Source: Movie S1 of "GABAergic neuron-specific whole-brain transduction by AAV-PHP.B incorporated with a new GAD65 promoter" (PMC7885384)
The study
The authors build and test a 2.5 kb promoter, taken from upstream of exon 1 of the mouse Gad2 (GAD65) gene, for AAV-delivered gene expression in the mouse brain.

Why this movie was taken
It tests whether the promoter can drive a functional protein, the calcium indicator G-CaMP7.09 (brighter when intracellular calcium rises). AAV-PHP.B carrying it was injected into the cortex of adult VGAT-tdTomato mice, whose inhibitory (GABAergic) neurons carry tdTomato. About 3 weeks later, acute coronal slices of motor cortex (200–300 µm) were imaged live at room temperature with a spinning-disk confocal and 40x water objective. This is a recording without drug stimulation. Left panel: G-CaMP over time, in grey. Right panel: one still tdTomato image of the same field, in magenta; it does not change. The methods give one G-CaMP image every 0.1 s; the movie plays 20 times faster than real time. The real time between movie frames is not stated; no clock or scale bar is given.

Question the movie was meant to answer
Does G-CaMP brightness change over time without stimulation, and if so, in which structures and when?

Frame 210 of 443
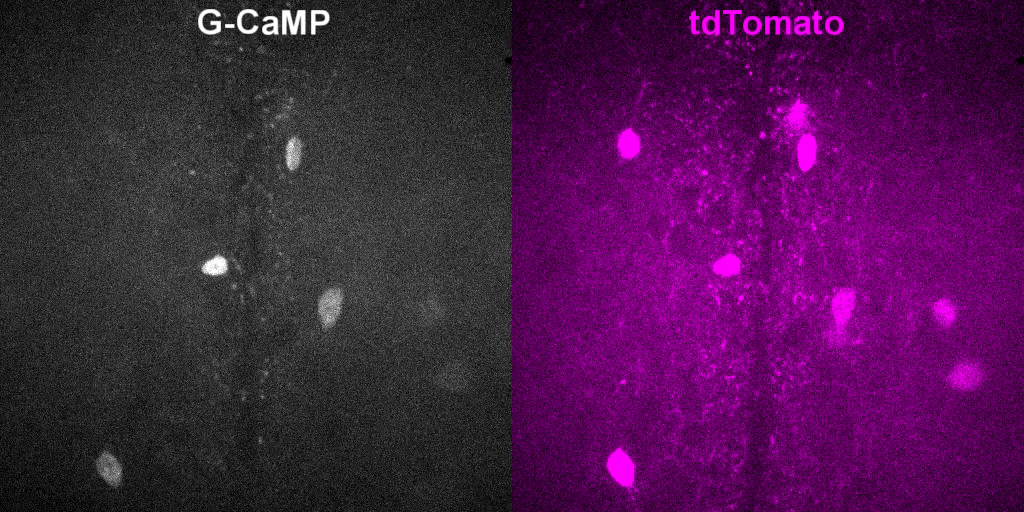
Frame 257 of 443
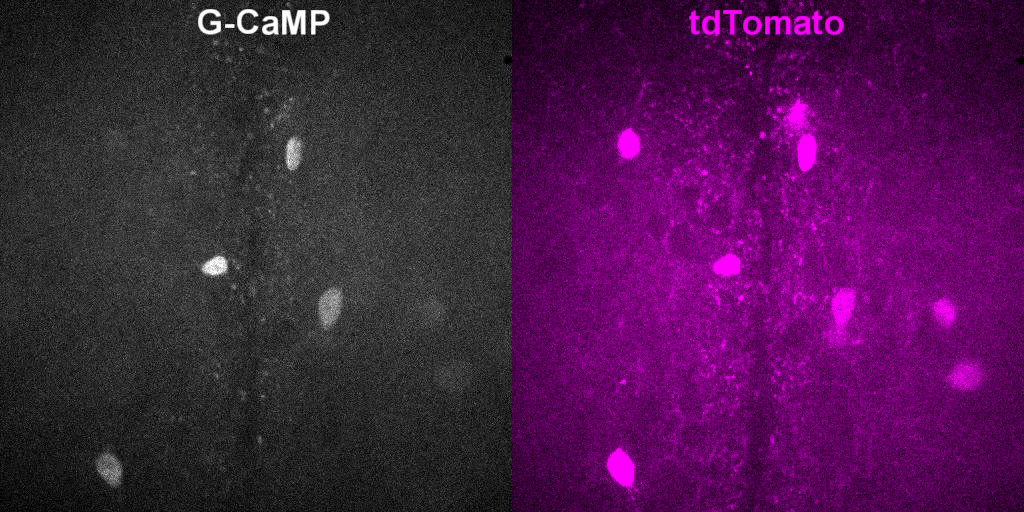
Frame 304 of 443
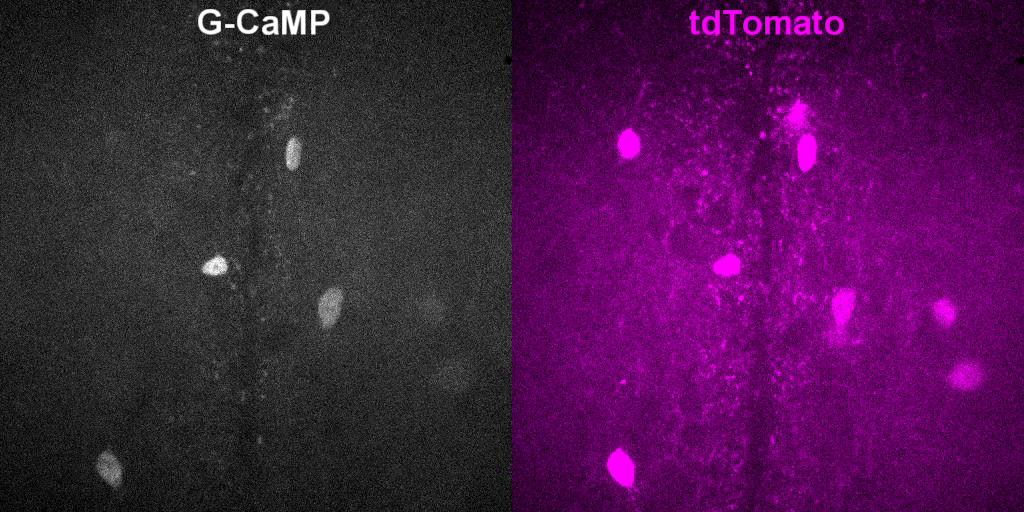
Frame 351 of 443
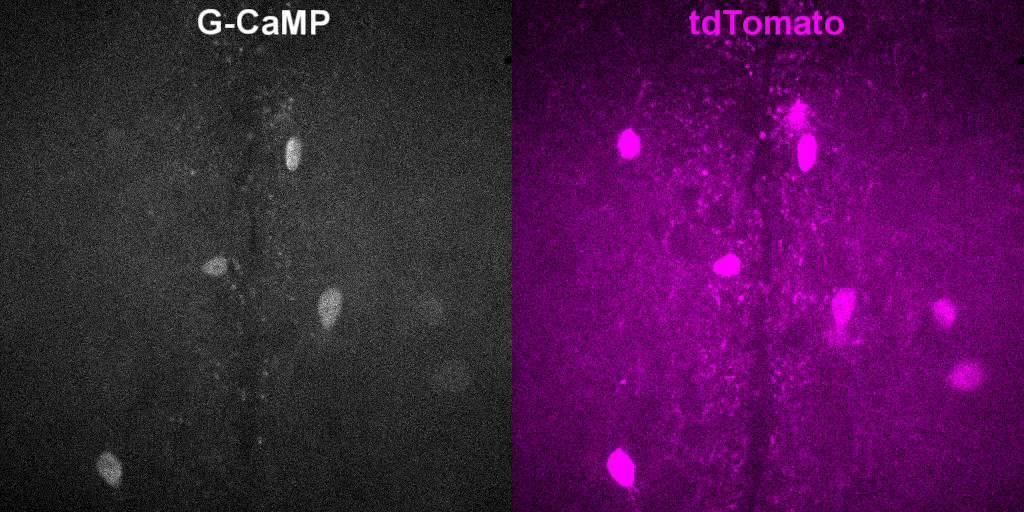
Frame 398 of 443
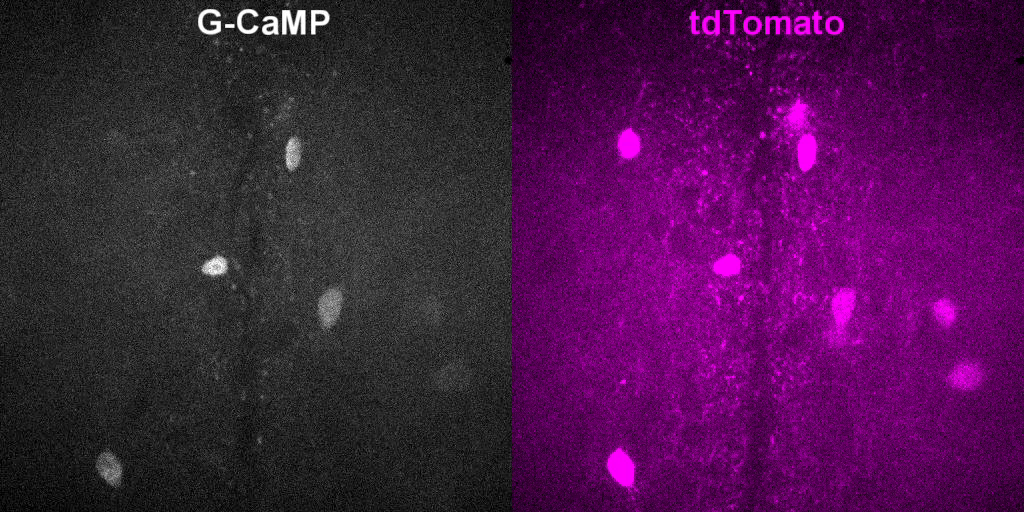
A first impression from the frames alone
Early transients seem to reset the elongated cell's clock instead of riding on top of it. The notes call the short-interval events 'extra events on top of the rhythm', but the listed peak times suggest otherwise. After the early event at 235 the next peak is at 248 (13 frames later). After 253 it is 264 (11 later), and after 399 it is 412 (13 later). Each follows about one usual 10-15 frame interval after the early event, whereas an undisturbed clock would have peaked near 240, 260 and 405. The event at 207 is ambiguous: the next peak, at 216, falls between the two predictions. Inference: a clock restarted by each event fits an intrinsic recovery process, such as an after-hyperpolarization or calcium-dependent potassium current, better than a fixed rhythmic input plus unrelated events. Only four early events have a visible successor, and spikes were not recorded.

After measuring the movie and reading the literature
Early calcium flashes restart this interneuron's slow clock
In one inhibitory neuron of a mouse cortical slice that flashes about every 12 movie frames, all 4 early flashes that could be followed delayed the next flash (2 restarted the timer fully, 2 by about half to two-thirds), as if each flash restarts a recovery period that is shorter after smaller flashes.

The decisive tests could not be run: nothing was evoked at a chosen phase, no blockers or voltage were recorded, and there is no second movie. What follows is about timing in one cell.

That cell, an elongated GABAergic neuron beside the vessel, flashes almost like a metronome. Of 34 clear events, five come early (peaks 207, 235, 253, 399, 441), and none is noise. Four have a visible successor.

Undisturbed intervals are 12.35 +/- 1.17 frames (n=24). After the four early events the cell waited 8.85, 12.35, 10.6 and 12.05. In 4 of 4 the interval spanning the early event was longer than every undisturbed one. Full reset misses by 1.8 frames rms, an untouched clock by 5.8, a blocked-beat clock by 6.7. The observation is confirmed with a correction: the restart was full in 2 of 4 and about 50% and 68% in the others, and the average wait afterwards was shorter than normal (p=0.0045). In the stretches without early events, phase drifts more than a jittered fixed clock allows, though neighbouring intervals are positively correlated, so slow drift is present too.

The partial resets have a likely reason. Larger flashes are followed by longer waits (rho 0.71, n=20). This survives detrending, first differences, a sampling null and never-clipped pixels, more weakly in the decay alone (0.55). A line fitted to undisturbed beats predicts the four waits with 0.99 frame error, against 1.97 for a constant wait, but misses event 399 by 1.9 frames. I found this rule after looking. Across all events, size also follows the preceding interval (rho 0.40-0.50), though not among undisturbed beats.

The paper's Fig 7 offers two more somas, read by eye. In 7b the trend is similar but marginal (rho 0.63, two-sided p=0.09, n=8). In 7a waits are shorter after small events than after big ones, but size does not predict the wait among big events (rho 0.14). They do not establish generality.

The inferred reading is a recovery process restarted by each event and lasting longer after bigger ones. Whether it is a potassium current, a pump, stores, or a presynaptic network is untested. Three visible somas and the background are flat at early events, but most cells are unlabelled. Indicator load may contribute.

The paper plots such rhythms without analysing timing. The nearest opened work is phase resetting in striatal LTS interneurons; refractoriness scaling with large bursts is known in the preBotzinger complex. What remains new is small: slow calcium-event reset, graded with size, in one cortical GABAergic cell. Evoking graded events at set phases under synaptic blockers would decide it.

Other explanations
1. Fixed rhythmic input plus unrelated events: error 5.8 frames, and the phase wanders without early events. For it: nothing found. About 4%.
2. Fixed clock with the next beat blocked: predicted waits 4-9 frames too long in 4 of 4. About 2%.
3. Recovery in a presynaptic or gap-junction-coupled network that this cell reports. Against: the four other traces (three somas and a background patch) show no step at early events. For: most cells in the slice are unlabelled and no blocker was used. About 30%.
4. Unhealthy or indicator-loaded cell, so a real reset but not normal physiology. GCaMP-X work reports Ca dysregulation discernible around 2-3 weeks after viral expression (PMC9699699). Untested here; about 30% as a contributor, compatible with the timing result.
5. Noise, saturation, sampling, drift or display artefact: tested, not supported. Below 2%.
6. A renewal process with occasional naturally short cycles: in spontaneous data this cannot be told apart from reset by an outside perturbation. Only evoked events could do so; not run.

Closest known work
Nearest opened: PMC7326000 (passages). Striatal LTS GABAergic interneurons are pacemakers whose resonance is explained by measured phase-resetting curves. Same: GABAergic pacemaker in a mouse slice, with reset. Differs: striatum, spike-scale timing, injected current. Left as new: a reset in slow calcium events of a cortical GABAergic cell (4 events, 1 cell), and the link between event size and the following wait.
PMC5827754 (opened, passages): large preBotzinger bursts leave excitatory neurons refractory. Same: size linked to recovery. Differs: brainstem network, excitatory cells, light-evoked bursts.
PMC10239822 (opened, passages): Na/K-pump after-hyperpolarizations lasting tens of seconds, deeper after more vigorous firing. A candidate mechanism; Drosophila motor neuron model.
PMC13355658 (opened, passages): slow rhythmic bursting in VLPO neurons, oscillations persisting in TTX in most tested cells; hypothalamus, no reset analysis in the passages read.
PMC9699699 (opened, passages): slow Ca oscillations in cultured cortical neurons and GCaMP-related dysregulation.
Not opened: PMC2947988 (phase resetting of cortical fast-spiking cells at gamma frequency) and PMC6964920 (burstlet theory). Ten searches gave no paper on slow Ca-event reset in adult cortical GABAergic cells.

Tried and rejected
Early peaks as noise (rejected). Skipped-beat clock (fails). Local fixed-clock fits after frame 180 are no better than renewal simulations, which by itself does not decide. A cue in three other somas or background at early events: none seen. Size-wait link as slow trend, sampling or clipping: not supported. Size rule among big events of Fig 7a: not found (rho 0.14). Two remote spots, (x 323, y 92) and (x 276, y 420), brighten with this soma at zero lag (r 0.78 and 0.49): probably its own processes (inference); the farther one hardly changes at two of four early events.

